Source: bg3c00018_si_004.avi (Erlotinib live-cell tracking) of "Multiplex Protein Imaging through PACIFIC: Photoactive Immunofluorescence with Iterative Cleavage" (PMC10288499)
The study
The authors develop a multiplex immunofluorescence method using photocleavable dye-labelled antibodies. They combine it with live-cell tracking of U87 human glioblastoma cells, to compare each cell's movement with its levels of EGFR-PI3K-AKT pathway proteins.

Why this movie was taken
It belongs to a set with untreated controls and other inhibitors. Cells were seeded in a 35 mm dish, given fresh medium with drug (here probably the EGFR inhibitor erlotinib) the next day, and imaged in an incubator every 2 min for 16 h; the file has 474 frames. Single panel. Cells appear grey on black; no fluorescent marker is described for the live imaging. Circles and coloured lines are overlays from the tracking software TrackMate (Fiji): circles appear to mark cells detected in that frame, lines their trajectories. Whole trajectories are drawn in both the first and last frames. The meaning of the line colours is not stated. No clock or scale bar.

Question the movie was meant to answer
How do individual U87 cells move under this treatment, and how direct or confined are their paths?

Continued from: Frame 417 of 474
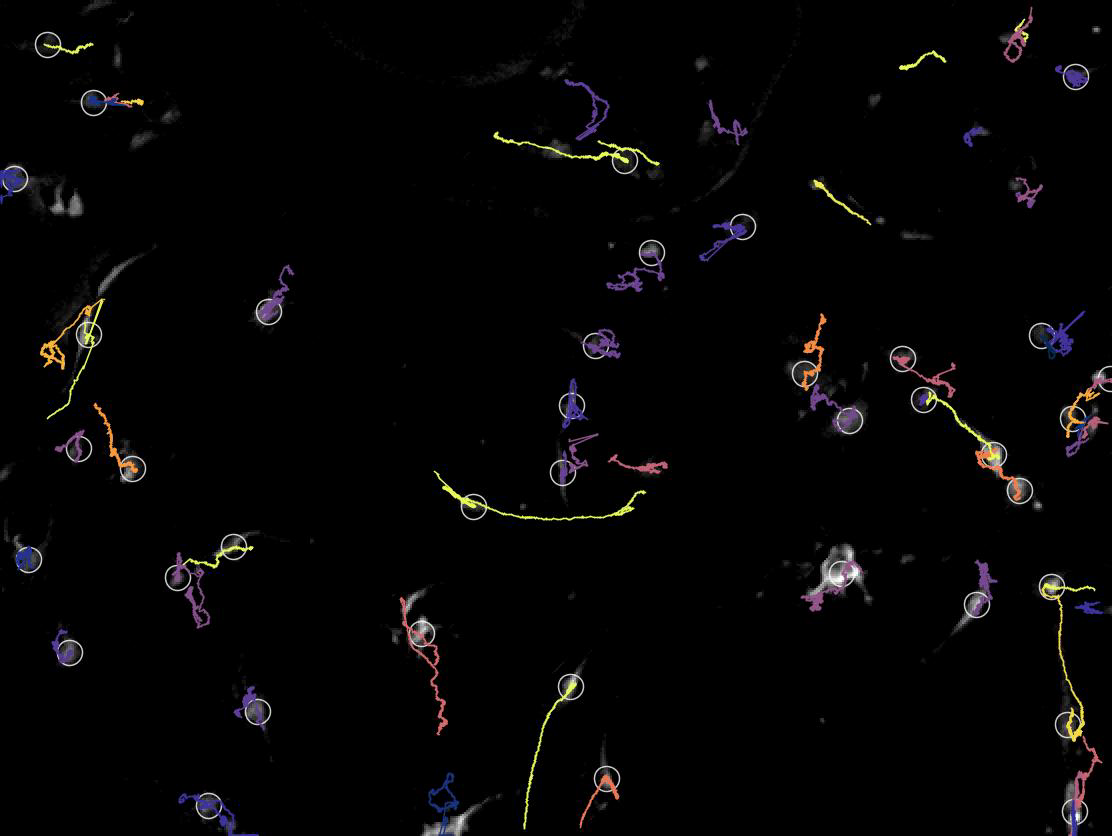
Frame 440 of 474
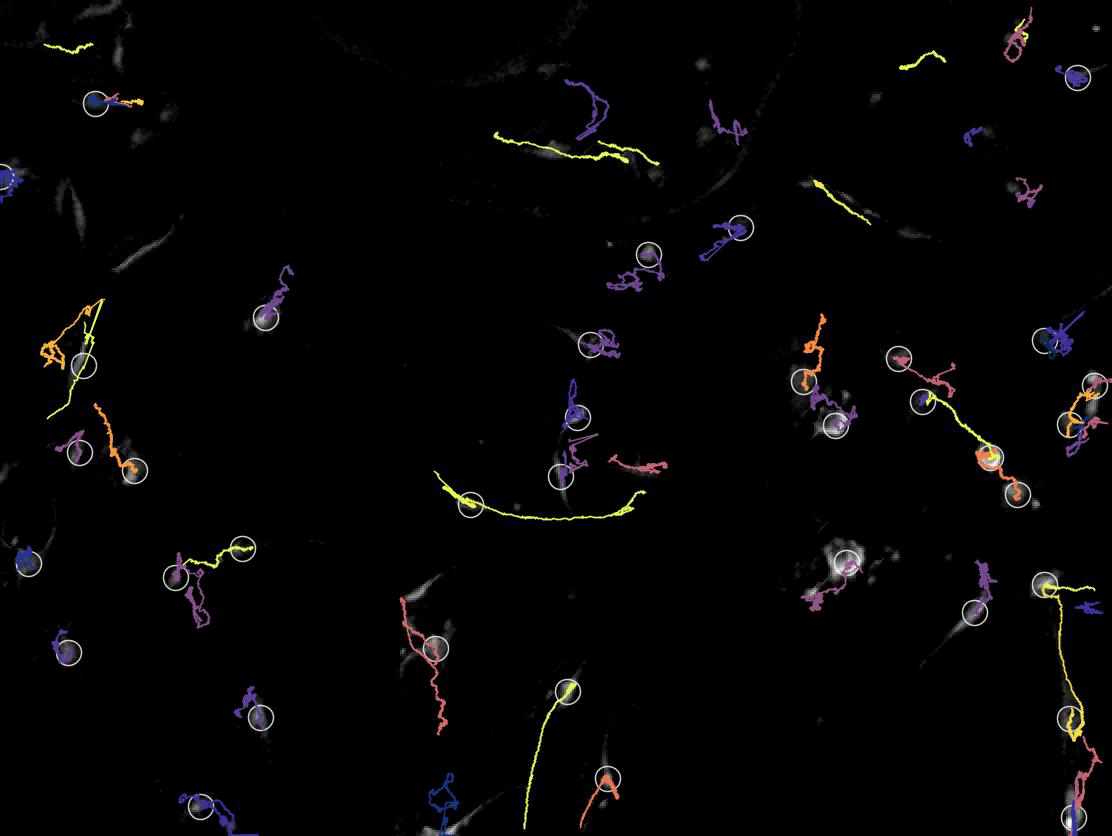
The recent divisions resolve into separate, crawling cells. At upper left, the two adjoining lobes thin from about 10 minutes and end as dim, tapered bodies lying nearly side by side, as daughters would when flattening and rebuilding adhesions after cytokinesis. They have not yet moved far apart. At left, the tracked daughter slips about a body width toward the lower left while its sister travels the opposite way as a free spindle, so each keeps the direction it took at cleavage.

In the lower centre, the tracked body broadens and advances about three-quarters of a body width, while the spindle it parted from stays behind as a bright, separate cell.

The broad cell at lower right of centre loses its upper arms, keeps an extension to the lower left until late, then gathers into a ring-like body ringed by small bright spots. These could be retraction remnants or blebs; its body shifts under a body width, so neither front won.

Just above it, the confined cell that had spread arms on both sides pulls them in within the last 10–15 minutes and becomes a compact, bright crescent with beads where its arms lay. This could be mitotic rounding or simple contraction. The long-arc cell stays stalled.

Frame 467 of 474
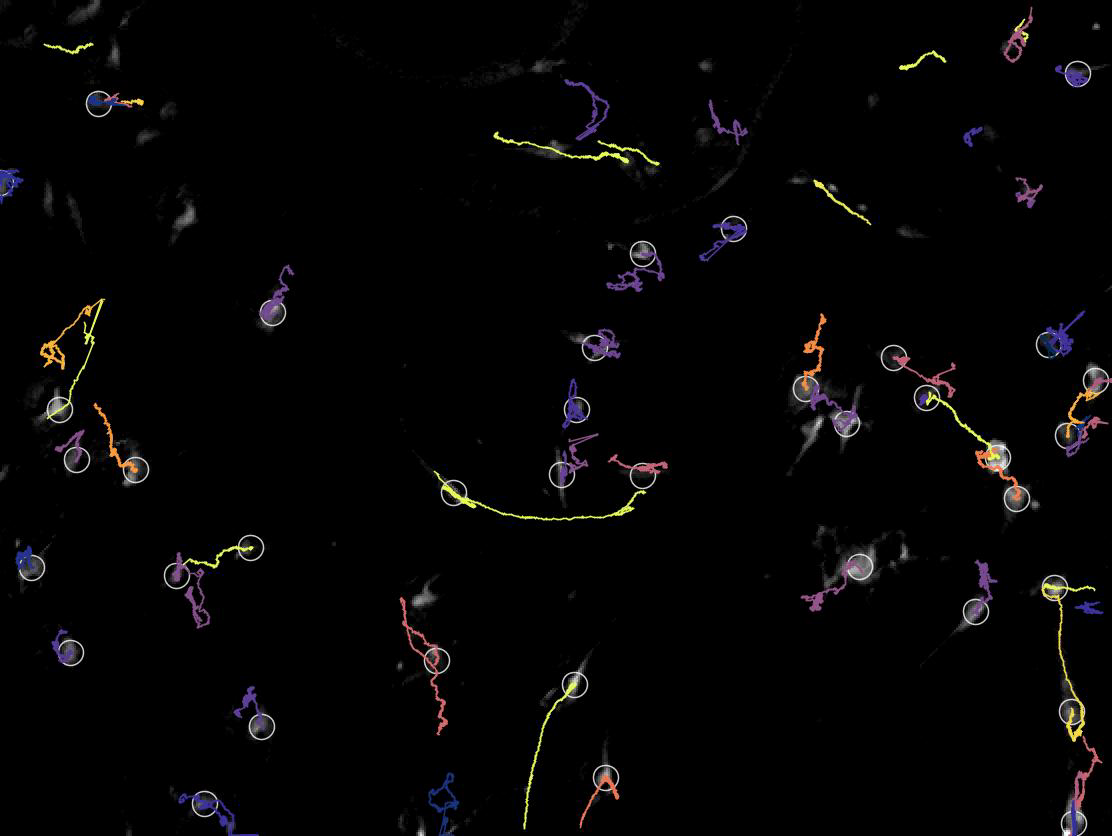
The confined cell just above the broad cell, right of centre, now divides. It stays compact for about 20 minutes, then within about 4 minutes shows two bright lobes separated by a dark gap. The untracked lobe lengthens into a tapered spindle pointing away, while the tracked body grows thin processes on other sides. The short rounding, abrupt cleavage and re-spreading of both halves fit cytokinesis; an overlapping neighbour emerging is less likely. This is not the cell that rounded twice in the first hours, which now sits still farther right.

At left, the tracked daughter travels steadily for about two body widths, so separation has become a run. Its sister moves the opposite way, shortens, and by about 35 minutes spreads into a broad, irregular body.

The daughters at upper left draw slightly further apart, strengthening that division. The broad cell at lower right of centre raises curved sheets again, so its bright spots probably were not death blebs. The long-arc cell, stalled for hours, creeps nearly a body width from about 20 minutes; it had kept the ability to move.

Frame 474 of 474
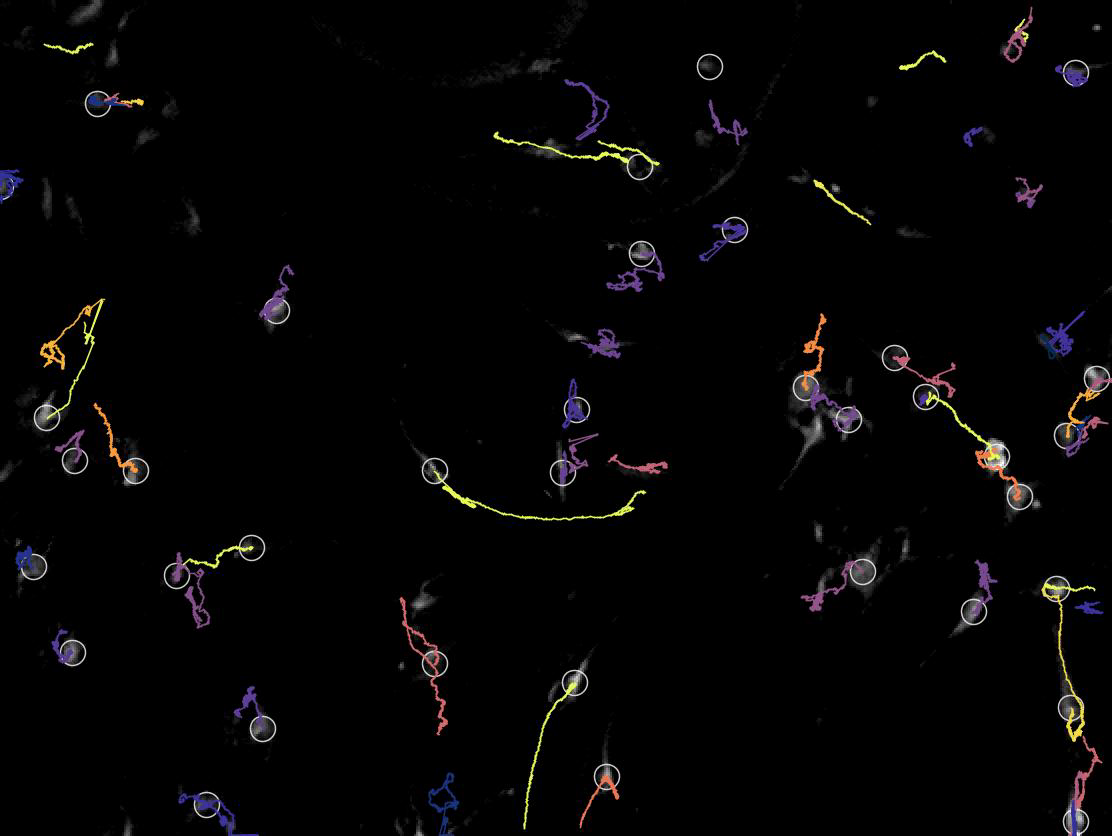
The long-arc cell speeds up again at the very end. It moves about a body width along its route in 14 minutes, most of it within about 4 minutes mid-interval, as if its rear had suddenly let go, though a detection shifting along the elongated body could add to that step. At left, the tracked daughter keeps its direction, adding about half a body width.

Right of centre, the untracked half of the cell that has just divided broadens at its upper end and puts out short arms, re-spreading beside its tracked sister. The two have not moved further apart. The broad cell below withdraws some of its sheets around a nearly stationary body.

A cell near the centre loses its detection while still visible, so some paths end before the cell does.

Overall, most of these cells remained confined, and a few made directed runs broken by stalls. Many also stopped to round, and a good share of those then divided. Whether EGFR inhibition changed any of this needs the control.

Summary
U87 cells move by balancing actin-driven protrusion, adhesion and myosin contraction. Here that balance rarely favoured one front for long, so most cells probed and changed shape around nearly stationary bodies. Directed travel was temporary. The long-arc cell set off at about 3–4 h, ran about seven body widths until about 7 h, then stalled or shuttled within little more than a body width until about 15 h, before advancing again. An upper-centre cell ran at about 5 h, a bottom-edge cell advanced about six body widths from about 6 to 12.5 h, and a spindle right of centre glided three body widths over some 6 h.

Rounding interrupted crawling, and much of it was mitotic. Eight divisions are well supported, at about 1.3, 2.4, 3.1, 4.3, 9.8, 13.1, 13.7 and 15.1 h, each with a compact phase of roughly 20–60 min and then two similar bodies. About five more are probable. A few rounded cells recovered with no visible partner. Cells therefore kept both motility and division. U87 cells lack PTEN [PMC6286748], which could sustain AKT signalling here, but no signalling was visible.

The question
The movie answers this partly. Most cells moved in a confined, back-and-forth way, while a minority took direct paths for part of the recording. Of 58 path segments lasting over 3 h, about 70% ended within two body widths of their start and eight went beyond three; the median ratio of net to total path was about 0.37. Frames 1 and 474 show the contrast, and frames 142, 211 and 474 show the long-arc cell's run, stall and later advance. Line colour tends to follow net displacement and directness.

Control 1, linked in a closely similar way, gave a similar mix (about 76% within two circle widths, median ratio about 0.33), so this comparison shows no clear drug effect. It is one field each, with broken paths, some untracked cells, no scale bar and an unconfirmed drug.

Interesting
First, many straight path segments began as daughters separating (frames 93–142, 157–174, 322–380 and 393–474), and a division in control 1 does the same. Post-mitotic spreading may therefore raise measured directness, and apparent reversals may be a track passing to a daughter. I am confident of this for the clearest pairs. A histone reporter with lineage tracking, scoring paths with and without the hours after division, would test its size.

Second, not every rounding was mitosis. One cell right of centre rounded at frame 33 and re-spread, then rounded again at frame 109; its patch later resolved into three bodies, so a hidden division is possible. A cell at the bottom also rounded and elongated again (frames 190–297). This could reflect weak adhesion or contractile pulses. I am moderately confident of the reversibility, but not of the cause. Nuclear, paxillin and myosin reporters, with ROCK inhibition, would separate these.

Third, the long-arc cell stalled for over seven hours, partly retraced its route, then advanced again (frames 211–474). It might keep a polarity axis, or follow deposited matrix or a surface feature. The behaviour is clear, but the explanation is a guess. Imaging PIP3, centrosome position and fibronectin, or using micropatterned substrates, would help.

